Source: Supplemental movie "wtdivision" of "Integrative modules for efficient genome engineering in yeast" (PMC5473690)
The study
The authors build a set of plasmids (pDK series) for inserting genes into marker loci of the budding yeast Saccharomyces cerevisiae, and try them out in several applications, including multi-colour imaging of organelles in living cells.

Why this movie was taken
It is the wild-type part of the multi-colour imaging test; a companion movie shows cells lacking INP2, a peroxisomal membrane protein. Cells (W303 background) were filmed by confocal 3D time-lapse with a 60x objective. The strain given for the wild-type timeline carries mCherry-SKL (peroxisomes), a nuclear localisation signal fused to far-red tagRFP657 (nucleus) and Vph1-GFP (vacuole). The movie has no colour key; from the fluorophores, red is probably peroxisomes, green the vacuole, and blue the far-red nuclear marker in false colour. This assignment is not confirmed. Single merged panel; no clock or scale bar is visible in the frames supplied, and the frame interval is not stated.

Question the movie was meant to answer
When, relative to one another, do the labelled organelles enter the bud during division?

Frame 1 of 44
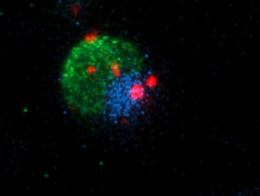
A budding yeast cell cannot build most of its organelles from scratch on a useful timescale, so it must deliver some to each bud while keeping a share. From other work, the myosin V motor Myo2 carries cargo along actin cables into the bud, gripping peroxisomes through Inp2 and the vacuole through Vac17 and Vac8, while Inp1 anchors some peroxisomes in the mother. The nucleus arrives differently: Myo2 helps bring it to the neck, and microtubules with cortical dynein then pull spindle and nucleus through (PMC8627559). This wild-type movie tests the order in which these routes deliver, against which loss of Inp2 can be compared.

Taking the probable marker assignment, the cell holds one large vacuole, with Vph1-GFP marking its membrane, and a single compact nucleus pressed against its side. Neither organelle extends into a bud, so both are still undivided and the cell has probably not begun nuclear division. Several mCherry-SKL peroxisomes are scattered: some overlie the vacuole or sit at its edge, and the two brightest lie beside the nucleus, on the side away from the vacuole. That outer pair may be near a bud site. Nothing labels the cell surface, but weak diffuse NLS-marker signal fills a roughly round cell without a protrusion, so there is no sizeable bud; a very small one could be hidden.

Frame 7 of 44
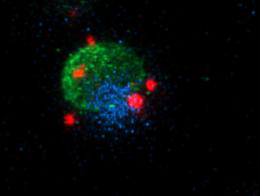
The cell is still before organelle partitioning: the peroxisomes rearrange while vacuole and nucleus each stay single, with no extension into a bud. The vacuole's outline flexes and recovers, and the nucleus remains pressed against its side.

The peroxisomes differ in mobility. The bright pair beside the nucleus barely moves, which fits tethering, either to the mother cortex through Inp1 or at a bud site through Myo2; position alone cannot separate these. The two overlying the vacuole sit apart, then come together and now read as one spot. Clustering or overlap in projection is likelier than fusion, since other work finds that mature yeast peroxisomes multiply by fission and do not fuse. At the vacuole's far margin, one peroxisome drops from view as another appears a quarter-turn or so away and stays; a spot is now back near the first position. With sampling this coarse, I cannot tell travel along actin from different peroxisomes entering view. None has clearly been delivered to a bud.

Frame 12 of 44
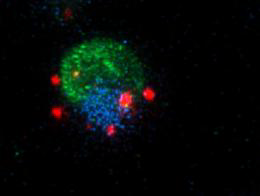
The cell keeps redistributing peroxisomes before any visible inheritance of its larger organelles. The two peroxisomes overlying the vacuole separate and come together again, which supports transient contact or overlap rather than fusion. By now only a small, weak spot remains there, while a new one sits at the nucleus's far edge, opposite the vacuole. That could be Myo2-driven transport, but it could equally be a different peroxisome entering view from another depth, so I would not call it bud delivery.

Other peroxisomes stay put. One beyond the vacuole's edge, near the nucleus, and the bright one touching the nucleus both persist, consistent with Inp1 anchoring. The bright one's outer neighbour is less fixed than I suggested, since it briefly dims and shifts inward.

The nucleus remains compact, with no anaphase elongation. A bright Vph1-GFP streak across the single vacuole may be a membrane fold, but no vacuolar extension leads toward a bud.

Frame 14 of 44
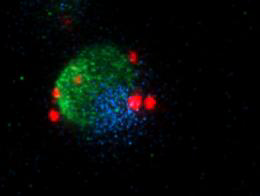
The mother is still rearranging its organelles, with no sign of delivery to a bud. The nucleus, still compact, shifts along the vacuole toward the bright outermost peroxisome while the vacuole spreads further down the nucleus's opposite flank. This is repacking, or cell rotation, rather than anaphase. The bright peroxisome touching the nucleus makes the same late shift, closing its gap with the outer one, which barely moves once whole-field drift is discounted. That weakens my reading of Inp1 cortical anchoring for the inner peroxisome; contact with the nucleus or nearby ER, or simple crowding, now fits as well. The outer one still looks tethered.

Two peroxisomes at the vacuole's far margin draw closer. The one at the nucleus's far edge disappears, then another appears across the cell at the vacuole's edge, so the earlier arrival did not persist as delivery would. Actin-based travel and movement through depth both remain possible. The vacuolar streak is gone, consistent with a transient fold, and no segregation structure has formed.

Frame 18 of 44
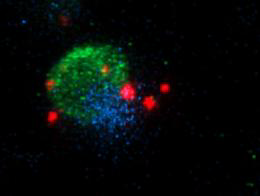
A peroxisome now moves out to the edge of the mother, ahead of any movement by the vacuole or nucleus. The peroxisome at the vacuole's upper margin runs along the vacuole's edge toward the nucleus, reaches the bright nucleus-side peroxisome and overlaps it as one elongated mass. That mass then resolves to a compact spot, while another peroxisome appears beyond the outer one, farther from the vacuole than any clear spot so far. The simplest reading is one peroxisome passing through, probably carried on actin by Myo2 through Inp2. A handoff of positions among the three, or arrival from another depth, is possible.

The outermost peroxisome lies right at the limit of the weak diffuse NLS signal that outlines the cell, and no protrusion is resolved beyond it. It could be at a bud site or in a bud only just emerging; from other work, peroxisomes enter even the smallest buds (PMC8627559).

A peroxisome overlying the vacuole also jumps toward this side, which fits polarised transport. The pair at the opposite margin stays behind, as Inp1-retained peroxisomes would. The outer peroxisome has separated from the inner one, so it may sit near the bud site rather than being anchored with it.

The nucleus remains compact, and the vacuole sends out no segregation structure.

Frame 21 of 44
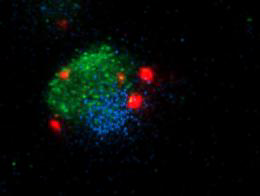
The cell's bud now becomes visible, while peroxisomes near it keep moving and regrouping. The outermost peroxisome meets its neighbour and the two become a single larger spot, most likely by overlap. A broken-up signal then appears beside the vacuole's near edge, probably a peroxisome moving while the stack was being collected. It resolves into one bright spot as the outer peroxisome vanishes, leaving only two bright spots on this side. The outer one may have travelled there, or joined the nucleus-side one.

In the last frame the weak diffuse NLS-marker signal, which outlines the cytoplasm, forms a short protrusion beyond the mother's edge on this side, with a faint mCherry smear at its base. This is probably the young bud. The earlier outermost position was not held, so stable entry is not shown, although the smear could be a moving peroxisome at its mouth. Myo2 pulling along actin could explain the quick moves.

The lower far-margin peroxisome stays put, still consistent with Inp1 anchoring, whereas its partner slides along the vacuole, so it is not firmly tethered.

The nucleus remains compact. The vacuole flattens and changes shape without extending toward the bud, so neither shows signs of partitioning.

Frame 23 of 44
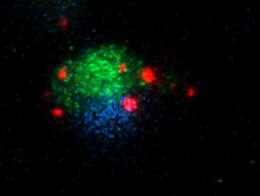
The cell now delivers vacuolar membrane and a peroxisome into its small bud almost together. The diffuse NLS-marker signal shows the bud lengthening to roughly a quarter to a third of the mother's width. Weak Vph1-GFP appears inside it first, with only a faint mCherry spot at its edge; one frame later a compact peroxisome sits near the bud's far end, well beyond the two bright peroxisomes, which both remain in the mother. Just beforehand, the inner one briefly looks elongated, as if a second peroxisome lay against it, but the traveller's origin is not resolved. Myo2 carrying it along actin through Inp2 fits the jump; entry from another depth remains possible, and it has yet to show it will stay.

The Vph1-GFP lies just beyond the outer bright peroxisome in both frames, while the main vacuole spreads toward that peroxisome. This may be the first vacuolar segregation structure, probably drawn by Myo2 through Vac17 and Vac8. The signal is weak, but it exceeds what the same place showed before. Vacuole delivery therefore begins within about a frame of peroxisome delivery.

At the opposite margin, two peroxisomes stay, as retained ones would. The nucleus has not elongated toward the bud, so it lags behind.

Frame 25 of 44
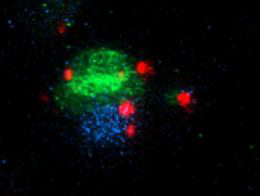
The cell now seems to be building up a stable peroxisome population in the bud, with vacuolar material beside it. The diffuse NLS-marker signal surrounds these organelles as a separate, growing bud. The distant peroxisome has not slipped back for good: the bud first shows two small clear spots, and then a single larger, brighter one, most likely the two clustered or overlapping. That supports delivery, probably by Myo2 through Inp2, over a brief excursion. Weak Vph1-GFP persists, first beside the spots and then on the mother-facing side of the bright one, separated by a dark gap from the main vacuole. This strengthens the case for an early segregation structure, whose connection may be too thin to see.

In the mother, the lower far-margin peroxisome fades out as another appears beside the nucleus, near the bright one, and stays. It may have crossed the cell or changed depth; either way, I was too confident that it was anchored by Inp1. The upper far-margin one remains.

The nucleus is still compact and wholly in the mother, so it trails both organelles.

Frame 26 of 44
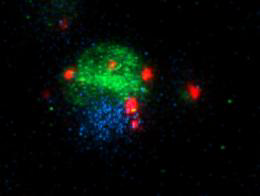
The cell keeps its delivered peroxisomes in the bud, which now looks like lasting inheritance. Discounting whole-field drift, the spot there lies slightly farther from the mother's nucleus-side peroxisomes, and is drawn out as two clustered peroxisomes might be. The weak Vph1-GFP stays on its mother-facing side and shifts outward with it. This fits both being held toward the bud tip by Myo2, or simply carried along as the bud grows; the diffuse outline of the bud is still lengthening. The vacuolar signal is still so faint that its inheritance remains tentative.

The mother's peroxisomes behave differently. The bright one at the vacuole's bud-facing edge slides toward the nucleus-side one without leaving the mother, so it is not firmly tethered. The one overlying the vacuole shifts away from the bud, so not all movement is bud-directed. The upper far-margin one hardly moves, consistent with Inp1 retention.

The vacuole rounds up, with no visible bridge to the bud. The nucleus stays compact in the mother, with no anaphase stretching.

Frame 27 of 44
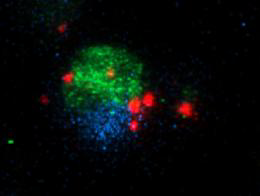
A second peroxisome is now moving toward the bud neck, while the delivered one stays in the bud without being fixed at its tip. The bright peroxisome at the vacuole's bud-facing edge slides along that edge, well beyond whole-field drift, and stops against the bud-facing side of the nucleus-side peroxisome. This fits Myo2 hauling it along actin through Inp2, but it remains on the mother's side of the narrowing in the diffuse cell outline, so it could also be pausing or tethered there.

In the bud, the peroxisome signal becomes compact again and shifts sideways and back toward the mother. That weakens my suggestion of tip-holding or outward carriage by growth. The weak Vph1-GFP now lies to one side of it rather than on its mother-facing side, so if this is vacuole, the two organelles move independently, as separate Myo2 adaptors would allow.

The far-margin peroxisome stays in the mother. The nucleus remains compact there, still trailing.

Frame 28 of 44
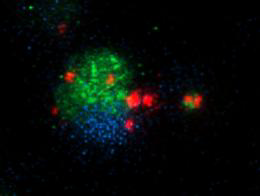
The bud now holds at least two distinct peroxisomes, with vacuolar membrane apparently among them. Its single compact spot resolves into a side-by-side pair, which supports my earlier reading of clustering; fission by the Vps1/Dnm1 machinery is possible but unnecessary, since two were seen arriving. The Vph1-GFP signal is clearer and sits between and against the pair, strengthening the case that some vacuole has been inherited. Both have shifted, so the separation I took as independent movement may have been brief or a matter of viewing angle. Myo2 could hold both in the same actin-rich region through its separate adaptors.

The second peroxisome has not crossed: it stays beside the nucleus-side one, so it is pausing or retained in the mother. The upper far-margin peroxisome also stays, as Inp1 anchoring predicts, while a dim one nearby moves in toward the vacuole's lower edge.

The mother's vacuole draws back from its upper bud-facing side, with no visible bridge to the bud. The nucleus remains compact and entirely in the mother, trailing both organelles.

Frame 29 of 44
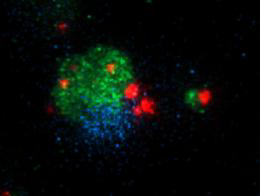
The bud keeps both inherited organelles, and they now separate. Its two peroxisomes come together into one bright spot at the bud's distal side, while the Vph1-GFP patch, broader than before, stays on the mother-facing side. The outward shift exceeds whole-field drift, so Myo2 may be drawing the peroxisomes toward the tip through Inp2 while the vacuole lags, although a turn of the bud could look similar. The patch's persistence further supports vacuole inheritance.

In the mother, the peroxisome beside the nucleus moves up to the outer one, gathering a group on the mother's side of the neck; none has visibly crossed. Several peroxisomes shift as if the mother's contents had partly rotated: the inner bright one moves up along the vacuole, and the far-margin one slides down. That sliding, unless a different peroxisome took its place, weakens my reading of firm Inp1 anchoring.

The nucleus remains compact and in the mother, still last.

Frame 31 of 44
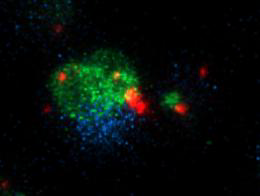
The bud is spreading its inherited organelles apart rather than keeping them together at its tip. The single bright peroxisome spot gives way to two weaker, well-separated ones: one beside the Vph1-GFP patch, the other much farther from the mother. This fits the clustered pair splitting, with Myo2 perhaps pulling each along a different actin cable. A weak spot on the patch's mother-facing side partway through could instead be a newcomer, and the crowded group near the neck cannot be counted well enough to exclude a crossing.

The bud's vacuole moves back toward the mother by more than the whole-field drift but remains separate, so the earlier outward shift was not steady delivery to the tip.

In the mother, one peroxisome steps toward the neck, then falls back into the group. The far-margin peroxisome slides back up while the inner one moves down, so the mother's contents probably turned back; this makes loss of Inp1 anchoring a less necessary explanation. The nucleus stays compact in the mother, with no anaphase stretching.

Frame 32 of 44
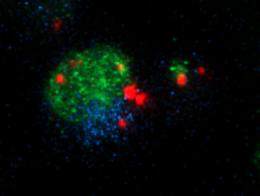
The bud regathers its organelles: the Vph1-GFP patch and the peroxisome beside it swing across the bud together, far beyond whole-field drift, while the distal peroxisome barely moves. The spreading I described last time was therefore temporary. Because the pair moves as a unit and the distal one stays, Myo2 may be hauling both along the same actin cables, or the peroxisome may be in contact with the vacuole; partial turning of the bud's contents is also possible. The patch now looks broken into pieces, which fits inherited vacuolar vesicles or tubules not yet fused, though the weak signal could exaggerate this.

In the mother, a peroxisome appears at the nucleus's bud-facing side as the dim one beyond the far vacuole margin vanishes; a crossing or a change of depth could explain this. The group near the neck now reads as two spots, probably through overlap, and none has visibly crossed. The vacuole pulls its edge back from them. The nucleus remains in the mother without stretching.

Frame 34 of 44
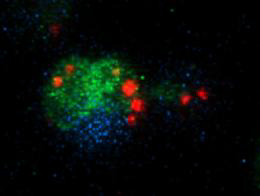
The vacuoles of mother and bud now appear joined across the neck, while the bud keeps stirring its organelles. The Vph1-GFP patch first shifts to the distal side of its companion peroxisome, with an empty neck behind it. One frame later it becomes a broader, fainter haze on the mother-facing side that runs without a gap to the mother's vacuole. This fits a vacuolar segregation structure of tubules or aligned vesicles, which in other work Myo2 draws in through Vac17 and Vac8. The bud's total Vph1-GFP has not yet risen, so no large delivery has happened, and a truly continuous membrane cannot be told from closely spaced vesicles.

The patch's parting from its companion weakens my idea of a pair travelling as a unit; crowding on shared actin cables is likelier than lasting contact. The distal peroxisome appears weak and smeared far to one side, probably moving during acquisition, before two compact spots lie side by side again. Partial turning of the bud may contribute.

In the mother, the peroxisome beside the nucleus moves toward the neck-side pair, and the three form a row, without a visible crossing. The vacuole spreads back against them while its opposite edge becomes notched. The compact nucleus stays in the mother, still last.

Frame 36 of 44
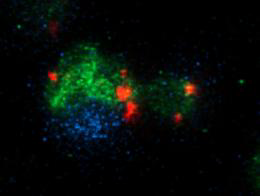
The mother is now passing vacuole into the bud through a visible trail across the neck. The Vph1-GFP signal first appears as a distal patch beside the bud's peroxisomes, joined to the mother by a faint trail, then spreads as a broad area across much of the bud while the trail persists. The bud's share of all Vph1-GFP rises from about a twelfth to about a seventh, so material is arriving; flattening or turning of the vacuole already there would not add signal. This fits segregation vesicles or tubules moving in and fusing. The bud's peroxisomes draw together into one elongated spot, then lie far apart along the vacuole's edge.

In the mother, a peroxisome slides along the vacuole's edge toward the neck-side group, beyond whole-field drift, while the group's two inner members merge by overlap. This further supports gathering near the neck, still without a visible crossing.

The mother's vacuole arches over the nucleus and withdraws from its far flank. The nucleus looks broader there, but not toward the neck, so this is probably uncovering or repacking rather than anaphase.

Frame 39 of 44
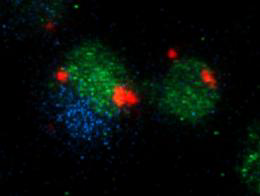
The mother now transfers much of the bud's vacuole: the bud's Vph1-GFP haze becomes a rounded vacuole, approaching the mother's in width, with peroxisomes at its rim. The bud's share of Vph1-GFP climbs from about a seventh to nearly a third, while the mother's own signal falls by about a fifth and the total hardly changes. That is what movement from mother to bud predicts, and argues against mere flattening or local synthesis. The Vph1-GFP trail across the neck vanishes, returns strongly, then remains more faintly, so delivery probably comes in intermittent tubules or vesicles that fuse in the bud. The bud's contents also swing back toward the neck and out again, more than the mother does, so bud turning contributes as well as growth.

The bud shows three peroxisome spots in two successive frames, then one compact and one elongated, probably two overlapping. Fission, an unseen crossing or a previously hidden peroxisome could supply the third. The mother's neck-side pair draws tightly together and its smaller neighbour disappears, by joining them or leaving unseen. The far-margin peroxisome stays, still consistent with Inp1 retention.

The mother's vacuole slides between nucleus and neck as the nucleus shifts back along the far flank. This supports repacking, not anaphase; the nucleus still has not been delivered.

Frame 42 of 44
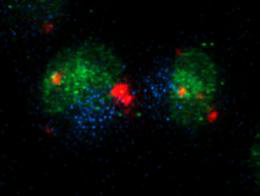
The cell now sends nuclear material into the bud, last of the three organelles. The nucleus first leaves the mother's far flank and comes up against the neck-side peroxisomes, as the vacuole clears the space between them. At that point the bud shows little more than the weak diffuse NLS signal that has outlined it all along. In the next frame a compact mass, about twice as bright as that haze, appears just inside the neck and persists on the mother-facing side of the bud's vacuole, while a substantial mass stays in the mother. The mother's NLS signal falls by about a fifth over these frames, as division of one nucleus predicts. The bud is by now roughly three-quarters as wide as the mother; in other cells too, nuclei enter large buds (PMC8627559). This fits anaphase, with cortical dynein and spindle elongation carrying part of the nucleus through. Yeast mitosis is closed, so a thin nuclear bridge may still join the two masses, but the weak signal resolves none.

The bud's vacuole gains little further Vph1-GFP, so most of its transfer came before nuclear entry. Its peroxisomes disperse into at least three spots around and over it. The bright neck-side group stays in the mother throughout, so retention now looks likelier than gathering to cross. The far-margin peroxisome also remains.

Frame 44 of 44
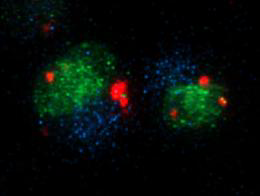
The cell is carrying nuclear division further, moving its two nuclear masses apart on either side of the neck. The bud's NLS-marked mass moves away from the neck and spreads along one flank of the vacuole, while the mother's recedes from the neck-side peroxisomes in the opposite direction. Their separation grows well beyond whole-field drift, which supports anaphase spindle elongation over a brief nuclear excursion. Neither a bridge nor its severing is resolved, so completed nuclear division and cytokinesis remain unproven.

The bud's vacuole first gathers toward the opposite flank, then rounds up again, probably as the arriving nucleus and vacuole repack. Its peroxisomes end as three spots around the vacuole, while the bright neck-side group and a far-margin peroxisome remain in the mother.

Both cells therefore hold all three organelles. Peroxisomes and vacuolar membrane reached the bud too close together to order securely; nuclear material followed almost twenty frames later.

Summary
A budding yeast mother divides its organelles by giving some to the bud and retaining others. From other work, Myo2 carries peroxisomes (through Inp2) and vacuole (through Vac17 and Vac8) along actin, Inp1 retains peroxisomes, and microtubules, dynein and the spindle divide the nucleus across the neck. The motors and adaptors are unlabelled here, and I assume the probable marker assignment. No marker was meant to show the bud, but weak diffuse NLS signal outlines it.

Through frame 20, the mother rearranged its peroxisomes around one vacuole and a compact nucleus; near frame 18 one peroxisome briefly reached the mother's edge. The bud became visible at frame 21. Faint Vph1-GFP was inside it at frame 22 and a compact peroxisome at frame 23, and both persisted. Bud organelles then gathered and separated repeatedly. The bud held about a tenth of the Vph1-GFP until frame 34, when a trail crossed the neck; by frames 40–41 it held over a third, in a rounded vacuole. A compact NLS-marked mass entered at frame 41. By frame 44 the nuclear masses had moved apart, and mother and bud each held all three organelles. Completed nuclear division and cytokinesis were not shown.

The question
The movie answers the question partly. Peroxisomes and vacuole begin entering a very small bud within about a frame of each other (frames 22–23), and the nucleus comes clearly last. The early pair's mutual order is unresolved, because the first signals are faint: a weak mCherry smear at the bud's base in frame 21, and the brief peroxisome at the mother's edge in frame 18, could mean peroxisomes started first. The vacuole's bulk transfer came much later, mostly in frames 34–41. Nuclear entry lagged the first arrivals by 18–19 frames, an interval I cannot convert to minutes, when the bud was about three-quarters as wide as the mother. Other cells show peroxisomes entering at bud emergence, vacuole 10–20 min later and nuclei at about 40 min (PMC8627559). In the companion movie, one cell lacking Inp2 likewise sends in vacuole (about frames 46–53) before nucleus (from frame 68), while its bright peroxisome cluster stays in the mother and none is clear in its bud. This is one wild-type cell, without a confirmed colour key.

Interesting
1. The mother kept a bright peroxisome group on its side of the neck to frame 44, while others entered the bud. This could be Inp1 retention, which tethers peroxisomes to the mother's plasma membrane in other work (PMC7659723), organelle contact or late gathering at the neck. Persistence is fairly certain, its cause is not. Tracking with a septin marker in *INP1* deletion cells would test it.

2. Bud peroxisomes and vacuole sometimes moved together, then parted (frames 31–36), rather than staying at the tip. Shared actin transport, transient contact or bud turning could explain this. The motion is clear, the mechanism a guess. A cortical marker would reveal turning; *MYO2* mutations blocking Vac17 or Inp2 binding separately would test coupling.

3. Vacuole inheritance ran in two phases: a small early portion, then a large transfer. In frames 34–36 and 38–39 a Vph1-GFP trail joined mother and bud, and between frames 34 and 41 the mother lost about as much signal as the bud gained. I am confident of transfer from the mother, less so whether it travelled as a tubule or as vesicles that fused. Bleaching the mother's Vph1-GFP between the phases, FM4-64 pulse-chase and conditional fusion mutants would distinguish these.

